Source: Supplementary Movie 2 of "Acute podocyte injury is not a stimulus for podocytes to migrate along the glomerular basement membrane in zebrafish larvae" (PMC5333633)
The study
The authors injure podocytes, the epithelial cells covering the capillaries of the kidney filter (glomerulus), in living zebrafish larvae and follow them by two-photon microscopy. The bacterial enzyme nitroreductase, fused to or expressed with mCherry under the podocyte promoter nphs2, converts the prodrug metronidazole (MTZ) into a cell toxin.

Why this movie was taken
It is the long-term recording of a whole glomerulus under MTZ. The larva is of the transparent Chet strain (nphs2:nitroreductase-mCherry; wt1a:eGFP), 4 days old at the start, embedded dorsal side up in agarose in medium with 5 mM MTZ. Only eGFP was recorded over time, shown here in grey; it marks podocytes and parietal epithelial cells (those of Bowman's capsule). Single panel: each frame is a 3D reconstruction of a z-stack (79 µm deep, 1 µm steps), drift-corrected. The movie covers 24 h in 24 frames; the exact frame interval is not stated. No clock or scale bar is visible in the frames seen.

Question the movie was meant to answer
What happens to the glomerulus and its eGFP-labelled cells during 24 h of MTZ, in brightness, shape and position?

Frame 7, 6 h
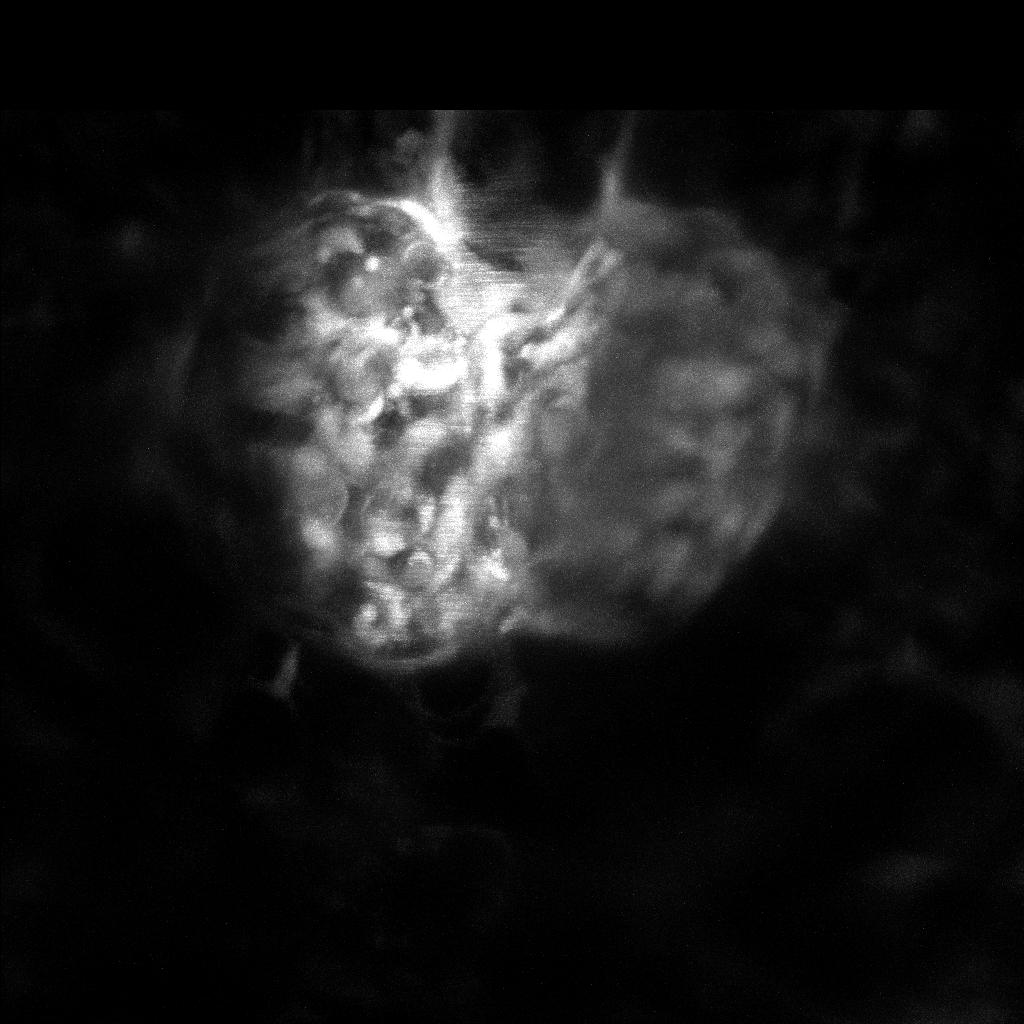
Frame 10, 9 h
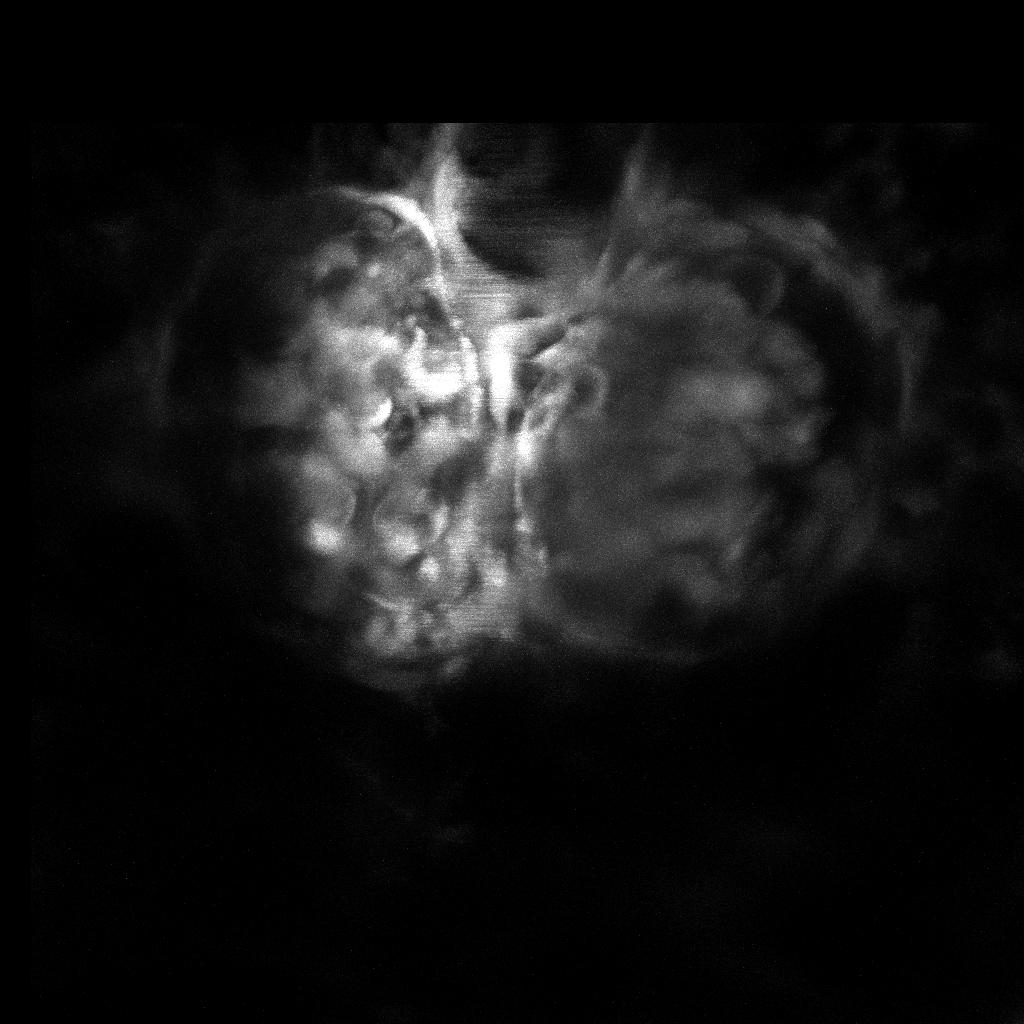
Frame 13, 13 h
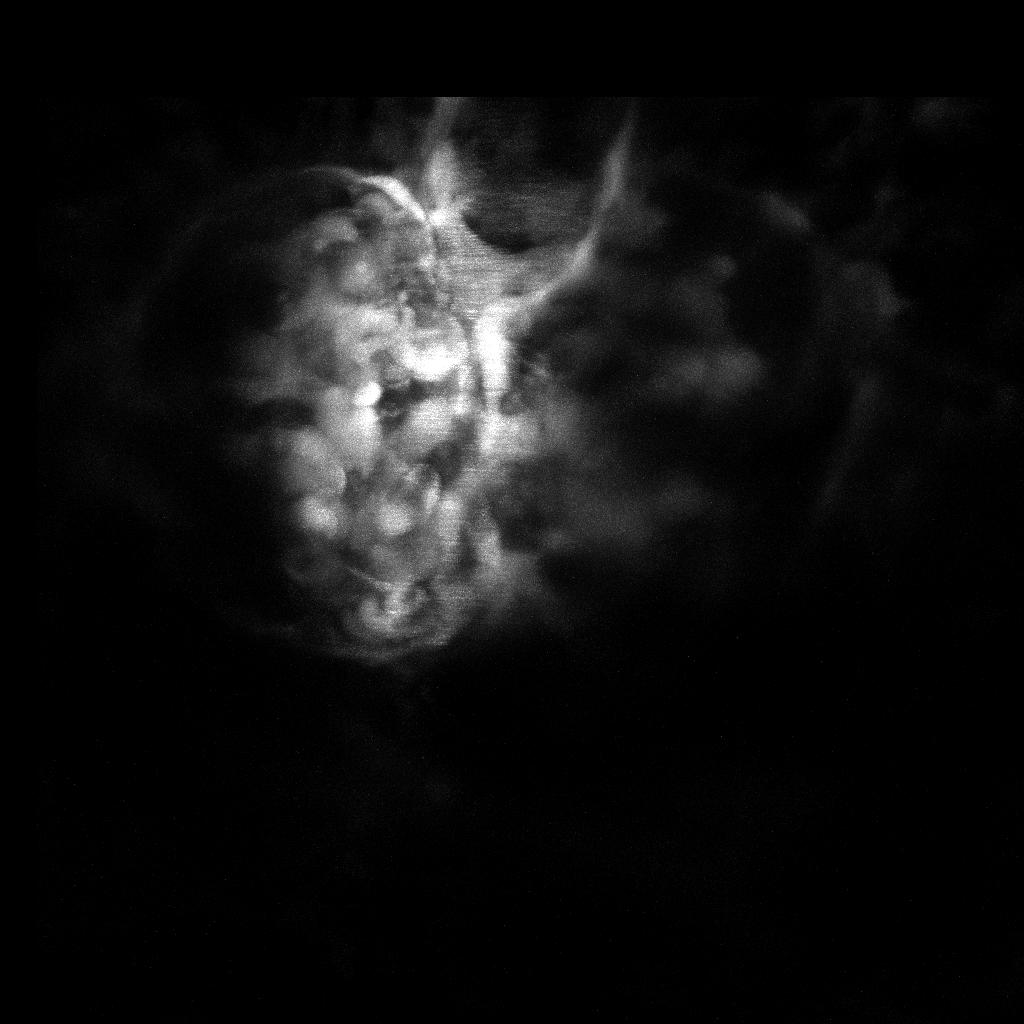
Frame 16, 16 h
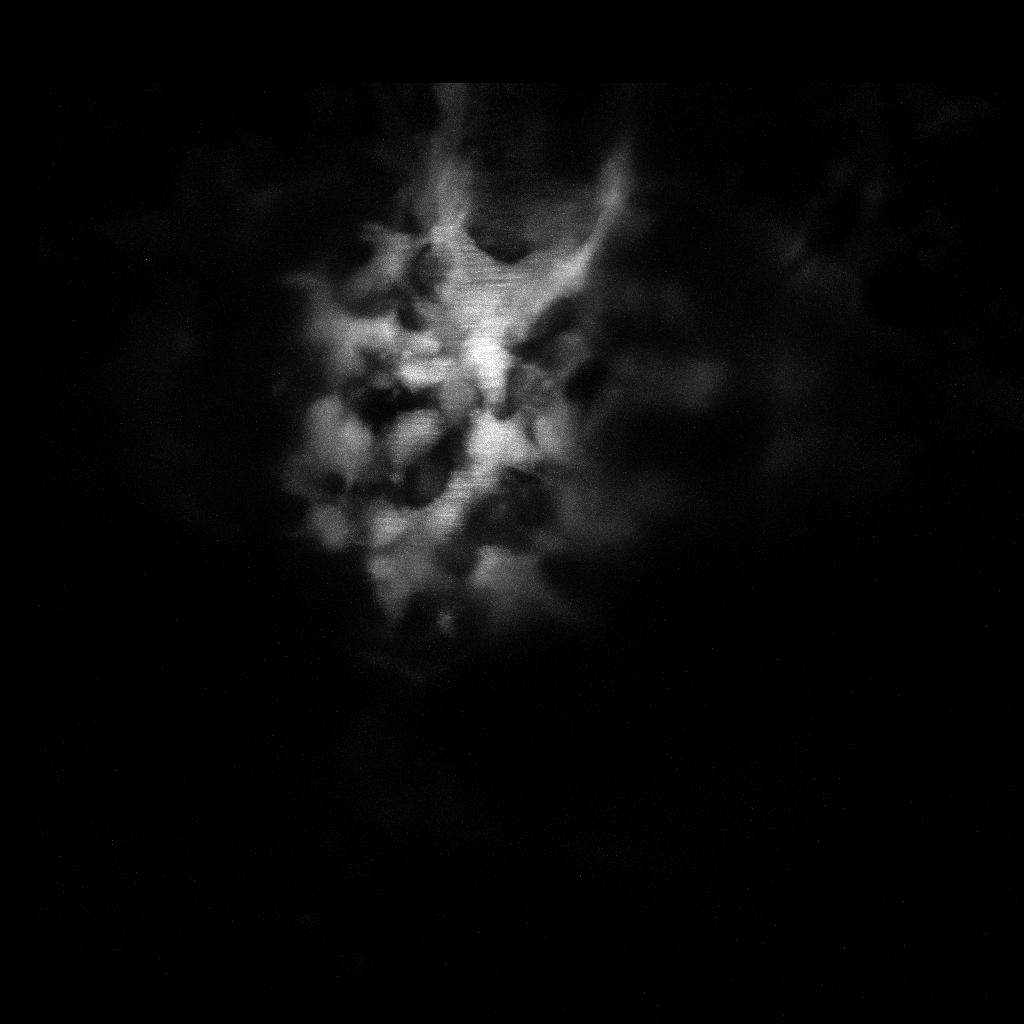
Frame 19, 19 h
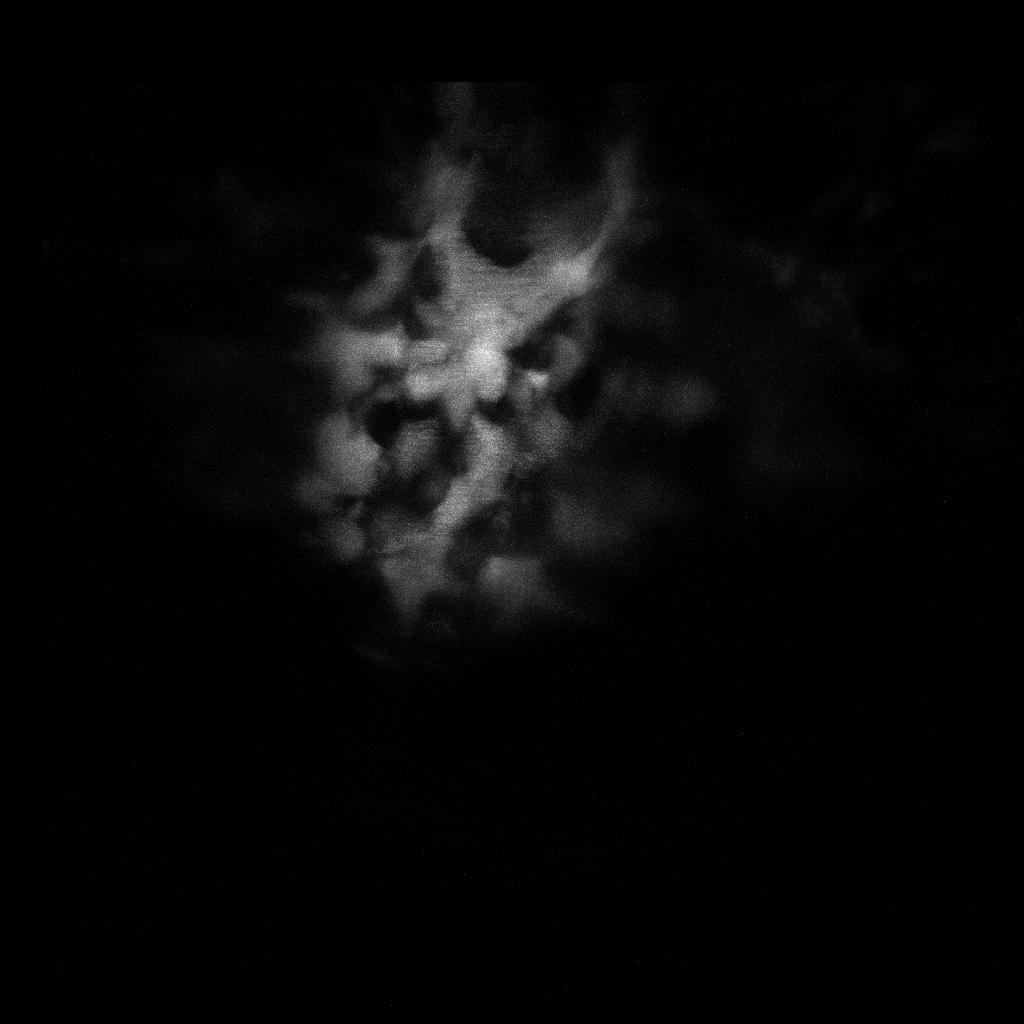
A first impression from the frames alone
Each lobe loses its labelled podocyte mass within one frame interval, about two hours apart. Seen: the dimmer lobe is a coherent dome at frame 12 and hazy patches at frame 13. The brighter lobe is nearly unchanged from frame 13 to 14, then many rounded profiles vanish together by frame 15. Independent poisoning of single cells should give scattered losses spread over hours. Inference: the cells of each lobe fail as a mechanical unit, either as a junction-linked sheet lifting off or because a shared fluid pocket bursts. No detached mass is seen, so rupture with loss of eGFP, or a tilt of the specimen, remains open.

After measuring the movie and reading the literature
Poisoned kidney-filter cells drop off half by half
In one poisoned zebrafish larva, most of the labelled filter-cell signal on one half of the kidney filter vanishes between two images, and much of that on the other half vanishes two images later, as the authors already reported for this movie.

Two tests that the mechanical claim needs are missing: no junction or fluid label, and no imaging faster than about an hour. A search for lifted material found no gain in signal to match the losses. What follows concerns one larva and its two lobes.

Podocytes wrap the capillaries of the kidney filter. Here they carry an enzyme that turns metronidazole into a toxin, and the first reader noticed that each half of the filter seems to lose its podocytes at once. The pixels largely agree. The right half drops from 34.8 to 12.0 grey levels between frames 12 and 13; the left stays near 89 until frame 14 and is 49.0 in frame 15. Cut into tiles, 57 of 63 on the right fall most at frame 13 and 47 of 51 on the left at frame 15, while the other half does not change. Without alignment the counts are 50 of 62 and 38 of 48. In the control larva none of 202 tiles halves.

The loss is not all-or-none. Each step holds about 60% of the loss between frames 9 and 20, the right lobe had been fading before, and some tiles stay bright. The survivors are consistent with podocytes lacking the enzyme.

Bleaching or scaling would not pick one half, and much larger early drift caused no such loss. Cropping of shallow planes at the left step remains a small possibility.

The best reading is group detachment in each half. Sections and micrographs show bare basement membrane and fluid-filled spaces under podocytes. Death in place is not excluded: dying podocytes are shown too. That the cells lift as a linked sheet, or that a pocket bursts, is inferred.

The capsule outline moves inward on the left after its loss, but only 1 of 4 bands follows on the right, and Figure 3b shows narrowing with a lobe in place. I do not rely on it.

Little here is new. The Results say of this movie that most podocytes detached in clusters and in a synchronized fashion in each half, and Supplementary Figure 4 shows a second larva losing one lobe ahead of the other. The mechanism is also in print for rats: merging pseudocysts that likely push podocytes off, and groups leaving together through their junctions. What is added is the size of each step and the two-frame delay. The finding is real, already reported, and scored low.

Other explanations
1. Cells die together and lose eGFP in place (about 20%, alone or mixed with detachment). For: no free mass or compensating gain; TUNEL-positive podocytes. Against: denuded capillaries. Not excluded.
2. Similar dose gives similar timing within a lobe, without mechanical linkage (about 30% as sufficient cause of synchrony). For: same drug and start; gradual loss before and after each step. Against: two internally synchronous halves two frames apart. Not excluded.
3. Tilt, drift or z-cropping (about 5%). Against: about 1 px raw lateral hub motion at the right lobe's step and about 11 px at the left's, while about 90 px between frames 3 and 5 caused no lobe loss; steps persist without alignment. The bright dorsal cap of the left lobe also disappears at frame 15, so loss of shallow planes there is not strictly excluded.
4. Bleaching or display rescaling (below 1%): would not pick one lobe in one frame.
5. Gap between frames 12 and 13: the labels skip 12 h; this could lengthen the interval but not confine the loss to the right lobe.

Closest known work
Nearest: PMC5333633 (opened, source). Same movie, same observation. Left as new: only the size of each step and the two-frame delay, in one larva.
PMC4264519 (passages read): FGF-2-treated rats, fixed tissue. Merging pseudocysts are argued to exert an expansile force, and podocytes detach in groups because junctions connect them. Same explanation; differs in species, injury, group size and lack of live timing.
PMC7665694 (passage read): cites metronidazole-induced apoptosis, pseudocysts and detachment as a robust zebrafish model; no lobe synchrony in that passage.
PMC12159891 (not opened, search opening only): nephrin, podocyte force and detachment.

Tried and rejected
Bleaching, lateral drift, display scaling and alignment error as causes: rejected. Detached mass searched for as a signal gain: none found. Right capsule tracking: inconsistent. Movie 3 as a replicate: ends too early. Literature searches returned no separate live report of half-by-half loss.

